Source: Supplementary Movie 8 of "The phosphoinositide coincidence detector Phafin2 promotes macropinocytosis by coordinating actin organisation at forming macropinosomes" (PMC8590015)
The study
The authors film living human cells, mainly the retinal pigment epithelial line hTERT-RPE1, taking up fluid by macropinocytosis, in which membrane ruffles close into large vesicles (macropinosomes). They ask where and when Phafin2, a protein with two lipid-binding domains (PH and FYVE), is found during this process, and what each domain contributes.

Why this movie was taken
It tests the PH domain on its own. A construct of two Phafin2 PH domains in a row (2xPH) is expressed together with full-length wild-type Phafin2. Green is most likely Phafin2-GFP and red most likely 2xPH; the colours are not stated for this movie. Some neighbouring cells look green only. The cells are most likely RPE1, stimulated with hepatocyte growth factor (HGF) just before imaging, as is usual in this study. Single panel, deconvolved fluorescence images, one every 5 s; printed clock 0 to 910 s. Scale bar 5 µm.

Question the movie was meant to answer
Where in the cell does the doubled PH domain go over time, and how does this compare with full-length Phafin2?

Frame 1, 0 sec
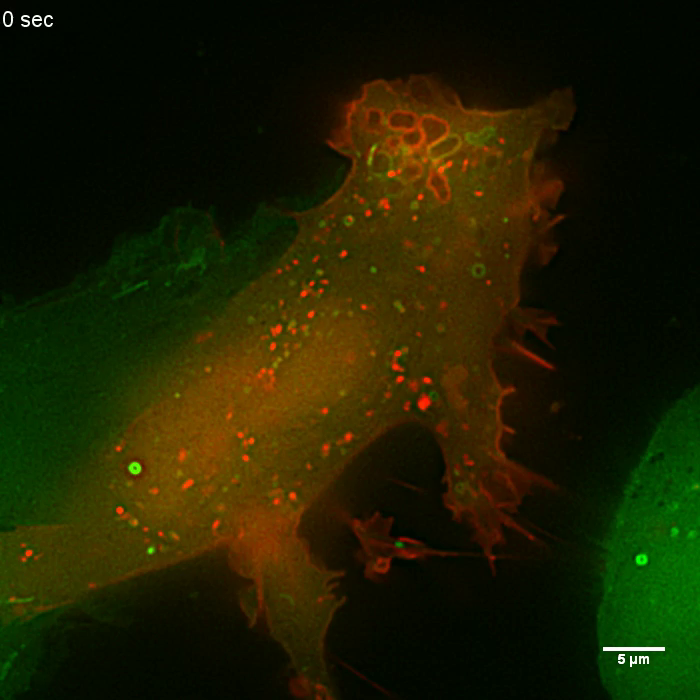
Macropinocytosis starts when growth factor signalling, here probably HGF, drives actin-rich ruffles that fold over and seal fluid into large vesicles. As these macropinosomes move inward, their membrane exchanges plasma-membrane phosphoinositides for endosomal ones, notably PI3P, which FYVE domains bind. Full-length Phafin2 carries both a FYVE and a PH domain, so its location could reflect either lipid contact or both. The tandem 2xPH probe lacks the FYVE domain and should show which membranes the PH domain recognises alone.

The co-expressing cell already looks active. One broad, ruffling end holds a cluster of micrometre-sized, irregular compartments, probably young macropinosomes, though a single frame cannot separate sealed vesicles from open cups. 2xPH outlines most of them, while a few neighbours carry more Phafin2, suggesting a mixture of stages. 2xPH also marks the cell edge, ruffles and thin protrusions, plus many cytoplasmic puncta of unknown identity, which could be endosomal or secretory carriers. Phafin2 instead lines small round vesicles deeper in the cell, including one very bright ring, largely without 2xPH; these are probably PI3P-bearing endosomes or older macropinosomes. Both proteins retain a diffuse pool, so much of each is not membrane-bound. Whether one vesicle passes from 2xPH to Phafin2 must be followed over time.

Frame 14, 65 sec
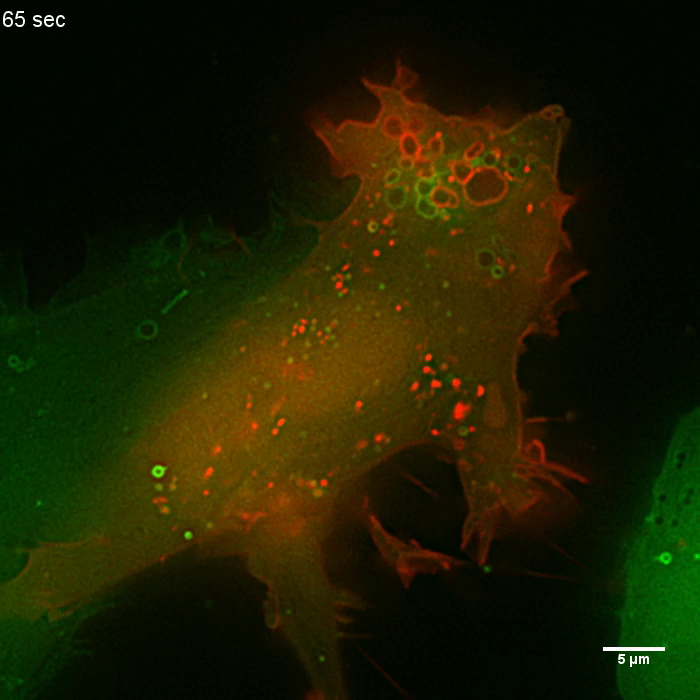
The ruffling end is still making macropinosomes, and its crowd of squeezed, irregular compartments is becoming rounder. This probably reflects sealing and release from actin pressure at the edge. 2xPH still outlines vesicles near the margin, while more of those on the inner side carry Phafin2. Two touching compartments in the cluster carry both proteins at 30 s and progressively lose 2xPH while keeping Phafin2 through 65 s, an early sign of lipid exchange, although crowding blurs where each rim ends. An irregular 2xPH-lined compartment present by 30 s enlarges and rounds by 50–55 s into a vacuole over 3 µm wide, perhaps through fusion or expansion.

Phafin2 also appears briefly near the plasma membrane. A ring at a protrusion carries 2xPH at 0 s and gains a bright Phafin2 signal around 10–20 s; flattened, elongated membranes in a ruffling lobe carry it around 45–60 s, gone by 65 s. So my first note tied Phafin2 too closely to deeper, older vesicles. These bursts may mark just-closing macropinosomes, before stable, probably PI3P-dependent binding. Deep Phafin2 rings persist with little 2xPH, suggesting the PH domain alone does not hold there.

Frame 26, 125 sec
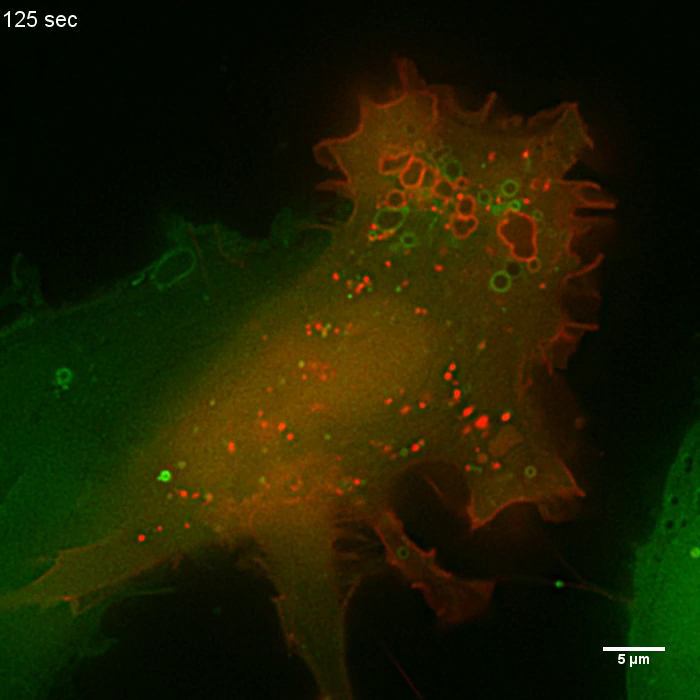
A macropinosome now visibly changes lipid identity, while the older ones drift inward and reshape each other. In the lower lobe, well away from the crowd, a single small ring is purely 2xPH-lined at 75–85 s, carries both proteins at 95 s and is dominated by Phafin2 by 105 s, without changing place. The handover takes about 10–20 s, as expected if the PH domain's ligand falls as the full-length protein's lipids appear.

The large vacuole is on another schedule. It rounds up, then stretches into a lobed, kidney shape by 105–125 s, probably by fusing with or being pressed against neighbours. It stays lined by 2xPH with little Phafin2 for at least 70 s, so either its maturation is slow or it is still open to the surface.

Phafin2-lined vesicles remodel separately. Two touching deep rings become one larger ring by 85 s, which suggests fusion, and it then persists. A nearby inner group pinches into a narrow chain and is lost from view by 125 s, having collapsed or left focus. Small Phafin2 rings also appear near the front around 105–115 s, so depth is a poorer guide to age than I suggested.

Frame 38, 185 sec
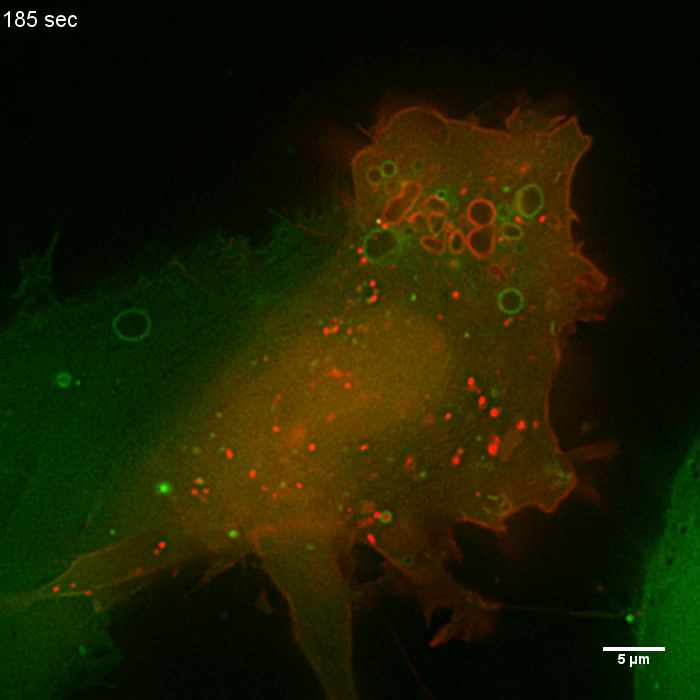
More macropinosomes are changing lipid identity, now near the front corner of the co-expressing cell. There a vesicle appears at about 155 s with a faint, mostly 2xPH-positive rim, carries both proteins by 165–175 s, and is dominated by Phafin2 at 180–185 s. A smaller vesicle beside it, 2xPH-lined at 165 s, carries both ten seconds later. This repeats the order seen in the lower lobe and fits loss of the PH domain's ligand as PI3P accumulates, although vesicles moving through focus could mimic part of it.

In the Phafin2-only neighbour, a flattened compartment at the edge rounds up and moves about 6 µm inward. Its Phafin2 rim fades around 145–155 s while its dark lumen stays visible, then is clear again by 175 s. An early and a later binding phase explain this better than focus drift.

The big 2xPH vacuole lengthens, then resolves into two touching round compartments by 165 s, probably through fission or separation of tethered vacuoles. Both keep 2xPH, so exchange timing differs widely between vesicles. Meanwhile the ruffling front draws back a few micrometres.

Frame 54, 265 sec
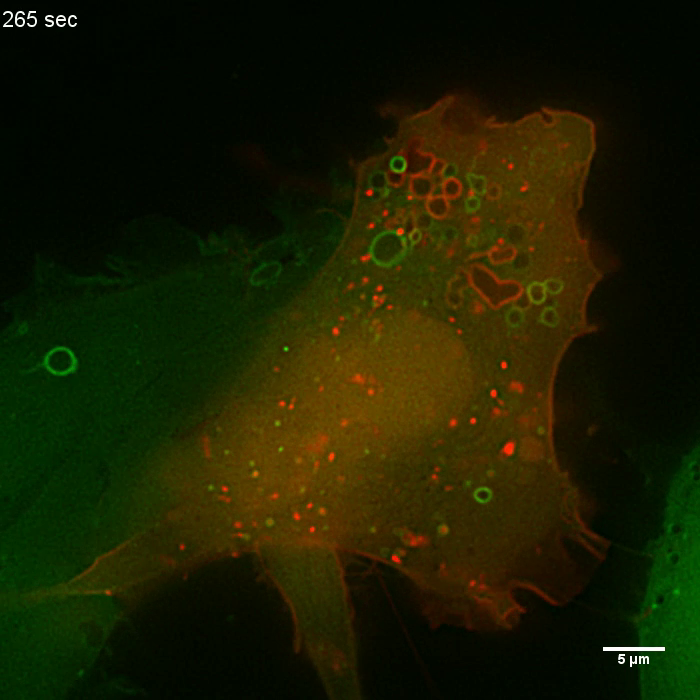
Both cells keep internalising and maturing macropinosomes. Just inside the lateral ruffling edge of the co-expressing cell, a small, squeezed compartment carrying both proteins at about 210 s becomes a round ring by 220–225 s, with Phafin2 dominating by 240 s. This supports the proposed lipid exchange. In the lower lobe, as the margin spreads forward, a short Phafin2 strand is followed by a small Phafin2 compartment that opens as a ring at 220 and 235 s, turns fuzzy at 240–255 s, and is a clear ring again from 260 s. It is probably being squeezed by actin, though movement through focus could contribute. I see no 2xPH on it, so a long 2xPH stage does not seem obligatory.

By contrast, the paired 2xPH vacuoles appear as one compartment by about 190–200 s. It crumples into a tangle at 225–235 s, reopens, and ends about 5 µm nearer the nucleus, still 2xPH-lined. Moving inward is therefore not enough to trigger exchange.

In the neighbour, the Phafin2 vacuole shrinks slightly, its rim brightens, and a thin tubule points along its inward path. Motors probably pull on it, and membrane may leave through such tubules. A new flattened Phafin2 compartment forms at that cell's edge.

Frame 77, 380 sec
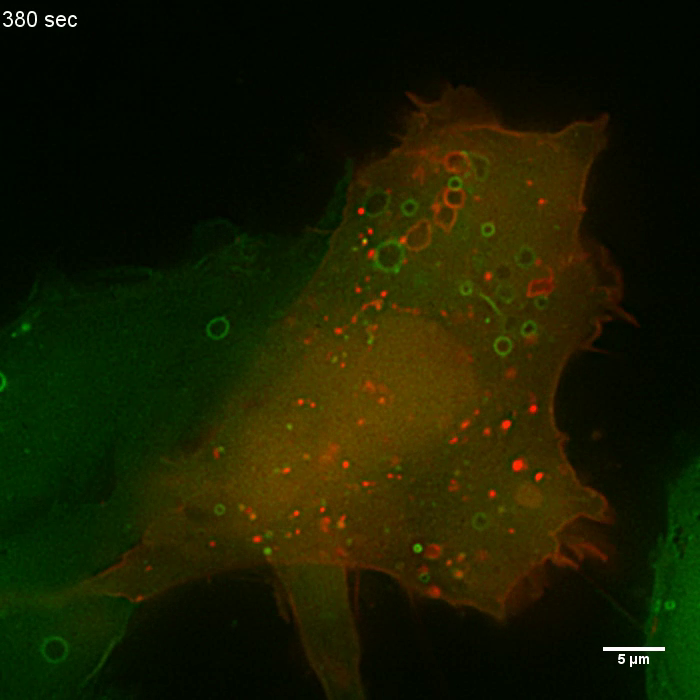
The co-expressing cell shifts from 2xPH-lined vacuoles towards compartments lined by Phafin2, partly by exchange I can follow. Touching the big 2xPH vacuole, two small rings carry both proteins at 260–265 s, fuse into one by 275 s, lose 2xPH by 295–300 s, and keep Phafin2 until it fades near 345 s. The big vacuole itself becomes lobed, then two compartments by 340 s; by 360–365 s both are gone without showing Phafin2, having collapsed, left focus or lost the probe. The front cluster thins to a short, 2xPH-lined chain.

Phafin2 also marks a strand extending from a small ring at 345–350 s, with strands up to about 2.5 µm long until 380 s, probably tubules. The large deep Phafin2 ring shrinks from about 2.6 to 2.2 µm across, nearly 40% of its volume if spherical, so it must be losing fluid as well as membrane.

The bright lower Phafin2 ring fades by about 305 s while its lumen stays visible, as after an early burst. In the neighbour, the flattened compartment seen at 260–265 s sheds its Phafin2 and can be followed inward as a rimless dark lumen until 375 s. A complete Phafin2 rim then appears within one 5 s step, too abruptly for slow PI3P build-up and possibly a delayed early burst.

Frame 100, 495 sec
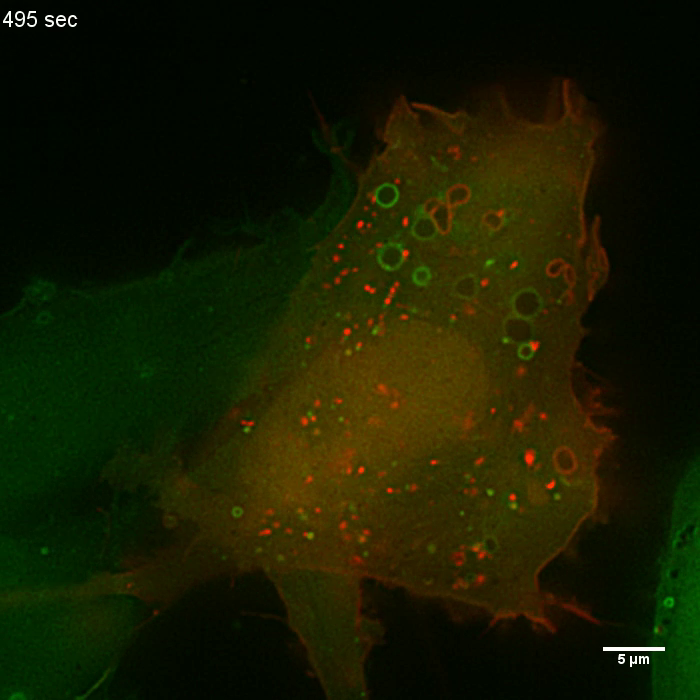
One member of the inner front chain now gives a clear lipid exchange. It is 2xPH-lined until about 405 s, carries both proteins at 415 s, and is brightly Phafin2-lined from 430 to 455 s, with 2xPH almost gone. Its rim collapses to a trace by 465–475 s while the dark lumen stays in view, so the burst lasts roughly 40 s. Its chain neighbours remain 2xPH-lined throughout.

In the lower lobe, a compartment carrying both proteins at 390 s becomes Phafin2-lined by 405 s. Phafin2 rings there line up by 440 s, join into a lobed compartment by 445–450 s, then appear as two touching rings whose rims fade by 480 s around visible lumens: tethering and partial fusion during the early burst. Near the nucleus, small Phafin2 rings give way to two larger touching ones, consistent with fusion.

At the lateral margin, a 2xPH-rich ruffle loops around fluid at 440–455 s, and by 495 s a 2xPH ring about 2 µm wide lies just inside, probably a new macropinosome.

The neighbour's round vesicle loses its Phafin2 rim by 420 s, though its lumen stays visible, then regains a faint rim around 445–475 s. That argues against defocus; the ring that appeared abruptly at 380 s probably belonged to the early burst.

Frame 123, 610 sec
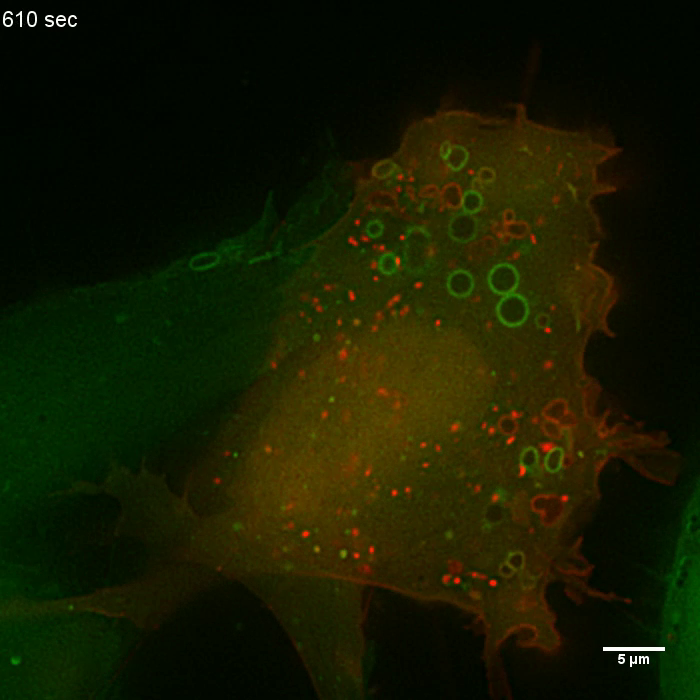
The co-expressing cell now shows lipid exchange and later Phafin2 binding on known vesicles. The front-chain vacuole that had its Phafin2 burst around 440 s, then lost most of its rim, regains Phafin2 gradually from about 495 s to a bright ring at 595 s, without 2xPH returning. That is a full sequence on one macropinosome: 2xPH, brief Phafin2, a dim interval, then lasting Phafin2, probably on PI3P.

Newer vesicles are at the first step. Just inside the lateral ruffle, a 2xPH-lined compartment still carries that probe at 515 s; a pair of small rings there carries both proteins at 535 s, is mainly Phafin2-lined by 550 s, then fades. Lower on that margin, Phafin2 gathers as a bright patch against a 2xPH ring at 545–560 s and lines it by 575–580 s, and a ring in the lower lobe switches between 565 and 580 s.

Deeper in, two touching vacuoles become one of nearly 3 µm at 530 s, consistent with fusion. This vacuole and its neighbours gain Phafin2 up to 610 s while lumens stay visible, favouring recruitment over focus drift. Another Phafin2 ring shrinks while moving inward.

Uptake continues: 2xPH-lined compartments multiply near the front and lateral ruffles, and the neighbour gains a flattened Phafin2 compartment at its edge.

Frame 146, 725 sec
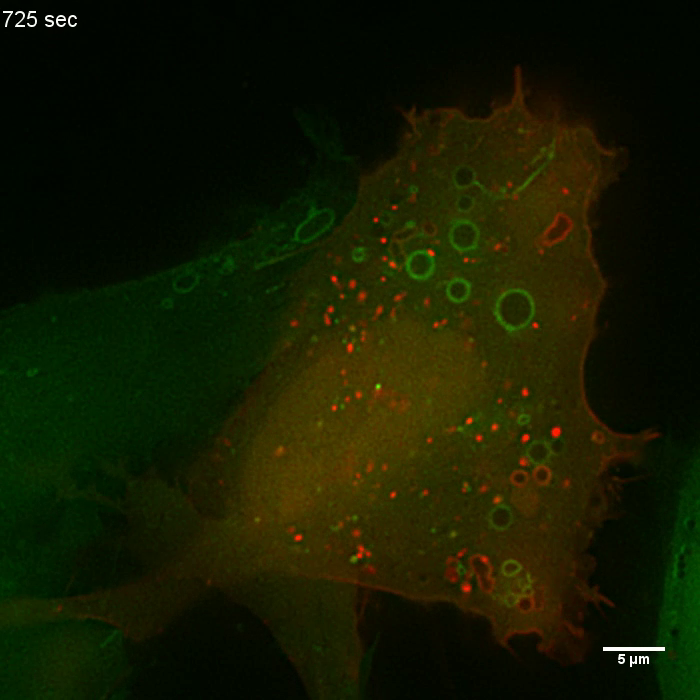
The macropinosomes in the co-expressing cell are fusing in their late Phafin2 phase and probably shedding membrane. Two touching Phafin2 rings, 2.3 and 2.4 µm wide, become one at 615 s. It is about 3.3 µm across at first and settles to 3.0 µm by 660 s, the size of a sphere holding the pooled fluid; pooled membrane would make one of 3.4 µm, so surplus membrane was probably removed as it rounded. Phafin2 also marks a thin tubule beside the lateral margin, which lengthens from about 7 to 10 µm between 665 and 685 s and is gone by 725 s, when another runs from near a front vacuole. In other work Phafin2 recruits the motor adaptor JIP4 to such tubules, only at the later stage (PMC8325962); that is plausible here.

Two binding phases gain support. Front rings bright with Phafin2 at 625–655 s fade while their lumens remain visible. A vacuole inside the lateral margin, nearly bare since about 480 s, begins to regain a faint Phafin2 rim around 725 s, without 2xPH.

Most front 2xPH compartments disappear, but one near the lateral edge enlarges and stays 2xPH-lined through 725 s. In the lower lobe, new 2xPH compartments crowd in from about 620 s, and several carry both proteins by 685–725 s. The neighbour's edge forms another large Phafin2 compartment.

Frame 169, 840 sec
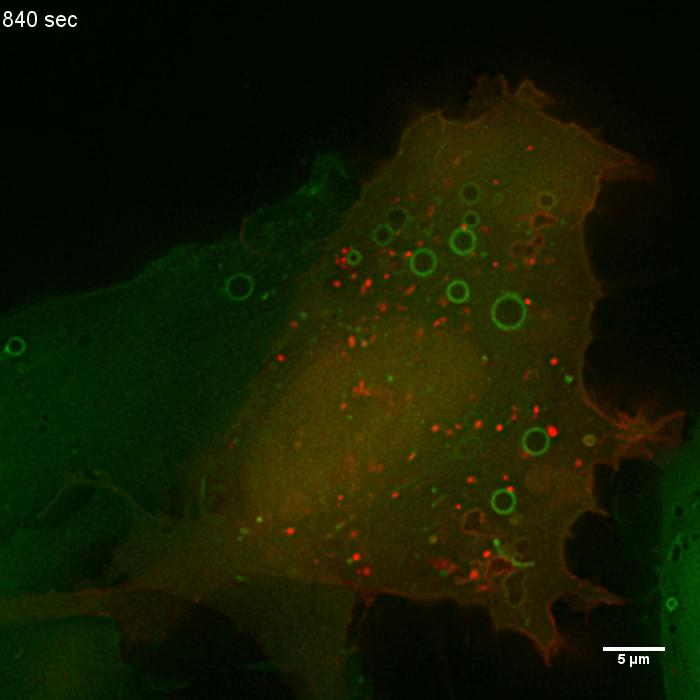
The late Phafin2 phase is strengthening in the co-expressing cell. Two nearly 2 µm vacuoles inside the lateral margin keep their size and visible lumens while their rims gain Phafin2 steadily to 840 s, without 2xPH. One last carried it around 445 s, the other around 580 s, so the dim interval varies. This fits gradual PI3P build-up rather than refocusing. The large deep ring shrinks from about 3.0 to 2.6 µm, losing roughly a third of its volume if spherical, so fluid must leave as well as membrane.

Further lipid exchange is likely. An irregular 2xPH compartment seems to move toward the nucleus, where a faint Phafin2-lined oval occupies its place by 800 s. In the lower lobe, some crowded compartments carrying both proteins at 780 s are mainly Phafin2-lined by 820 s, while adjoining ones keep 2xPH. The persistent 2xPH compartment near the front breaks into irregular pieces without clear Phafin2, weakening my suggestion of delayed exchange. 2xPH also marks a growing lateral ruffle.

In the neighbour, the large edge compartment loses its Phafin2 rim by about 750 s, and what is probably the same vacuole regains it from 805 s. Another vesicle travels roughly 15 µm inward, including about 7 µm between 800 and 820 s, a speed suggesting microtubule motors, probably dynein. Its rim is faint at 725 s and brightens to 795 s without visibly vanishing.

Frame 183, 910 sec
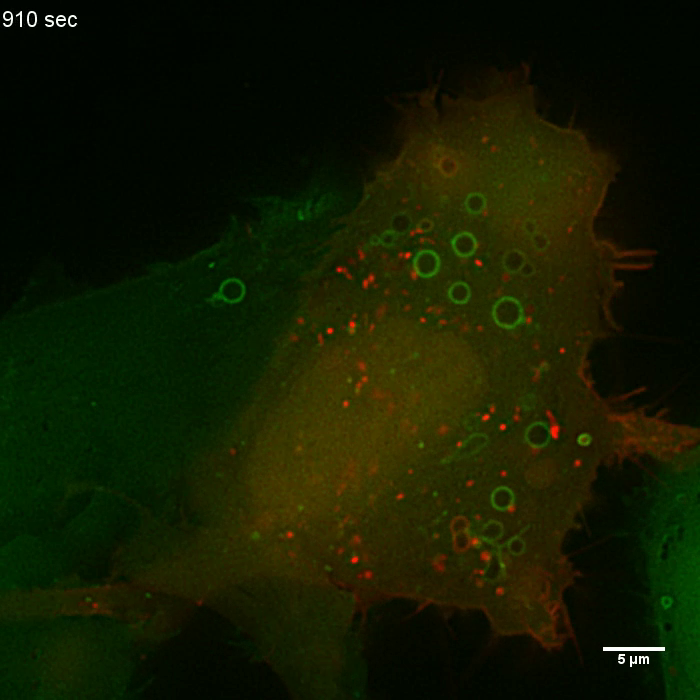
The co-expressing cell now shows delayed lipid exchange: I was wrong to doubt it at 840 s. The irregular pieces inside its front lateral margin still carry 2xPH at 850 s, carry mainly Phafin2 by 865–875 s, briefly send out a roughly 3 µm Phafin2 tubule, then round up. Their rims fade by 900 s while the lumens stay visible, matching the brief first Phafin2 phase. Actin pressure probably eases as they round.

Nearby, an older front vacuole strengthens its Phafin2 rim without 2xPH. The large deep ring keeps contracting, from about 2.6 to 2.3 µm, another third of its volume if spherical. In the lower lobe, touching 2xPH compartments sit beside Phafin2 rings and tubules, so neighbouring vesicles mature on different schedules. A new 2xPH ring near the front suggests continued uptake.

Overall, 2xPH favours plasma membrane, ruffles and young macropinosomes, and leaves around the first Phafin2 burst. Its ligand may be PI4P, also plausible for the puncta; other work reports that Phafin2 senses PI4P with its PH domain together with PI3P on nascent macropinosomes (PMC10178739), but this movie cannot identify it. Lasting late binding probably needs FYVE–PI3P contact.

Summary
Macropinocytosis folds ruffles around fluid, and the new vesicles then swap plasma-membrane lipids for endosomal ones. At 0 s the co-expressing cell holds a crowd of squeezed, mostly 2xPH-lined compartments behind its ruffling front, while Phafin2 lines others, including a very bright deep ring. Many 2xPH compartments lose the probe as Phafin2 arrives, first clearly at 75–105 s in the lower lobe, then at 155–185, 260–300, 405–435, 515–550 and 850–875 s. The handover takes about 10–40 s. Others persist for minutes, and one large vacuole disappears by about 365 s without visibly converting. The first Phafin2 phase is brief: rims fade while lumens remain visible, and Phafin2 later returns without 2xPH. One front vacuole shows the whole sequence: 2xPH to 405 s, Phafin2 at 430–455 s, a trace at 465–475 s, and a bright Phafin2 ring by 595 s. Late vesicles fuse (530 and 615 s), extend Phafin2 tubules (665–725 s) and contract. By 910 s smooth Phafin2 rings dominate the front, though a few 2xPH rings suggest uptake continues. PI3P probably sustains the late phase, but no lipid was imaged directly.

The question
The movie answers this well for location, less for cause. The doubled PH domain marks the plasma membrane, ruffles, numerous puncta and many young macropinosomes, then leaves around Phafin2's first burst. Full-length Phafin2 joins briefly around that changeover and later binds more lastingly, where 2xPH is absent. The pattern shows at 0 and 185 s (separate populations), 75–105, 405–455 and 850–875 s (exchange), and 595, 840 and 910 s (Phafin2-only rings). The PH domain alone therefore reaches early membranes but does not stay on late ones, so late binding probably needs the FYVE domain. A companion movie agrees: a PH-mutant Phafin2 (R53C) misses the early ring but joins the late one. Other work finds that FYVE is needed for both phases (PMC10178739), so 2xPH reports one half of the early contact. Overall 2xPH signal falls by over a third, probably through bleaching, which makes late 2xPH rings harder to see but cannot explain switches within 20 s. Crowding, focus drift, unconfirmed channel identity and the lack of lipid probes leave sealing time and ligands unresolved.

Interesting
First, 2xPH persists for very different times on neighbouring macropinosomes, from no visible stage to minutes. Sealing or lipid turnover may vary, or the probe may shield its ligand and delay exchange. The unbound interval before late Phafin2 also varies, from under a minute to about four minutes. In the Phafin2-only neighbour, one lumen stays rimless for over a minute, then gains a full rim within 5 s at 380 s, as if waiting for a trigger such as sealing. I am confident of the variation, not its cause. A membrane-impermeant dye pulse would time sealing, and a lower probe dose would test shielding.

Second, Phafin2 marks tubules up to about 10 µm long (665–685 s), while the largest ring contracts from 3.3 µm at 615 s to 2.3 µm at 910 s, about two-thirds of its volume if it stays spherical and in focus. Tubules may export membrane, perhaps through JIP4, but fluid must leave too, probably following ions. I am confident of the tubules and contraction, less so of their link. Cargo and dextran imaging with JIP4 depletion, and ion-channel inhibitors, would test it.

Third, bright 2xPH puncta often sit against Phafin2 rings (380, 725 and 910 s). They could be PI4P-rich carriers or lysosomes docking or delivering lipid, though chance proximity or probe aggregates are possible. My confidence is low. Fast volumetric imaging with PI4P, Golgi and lysosome markers would test this against randomised positions.

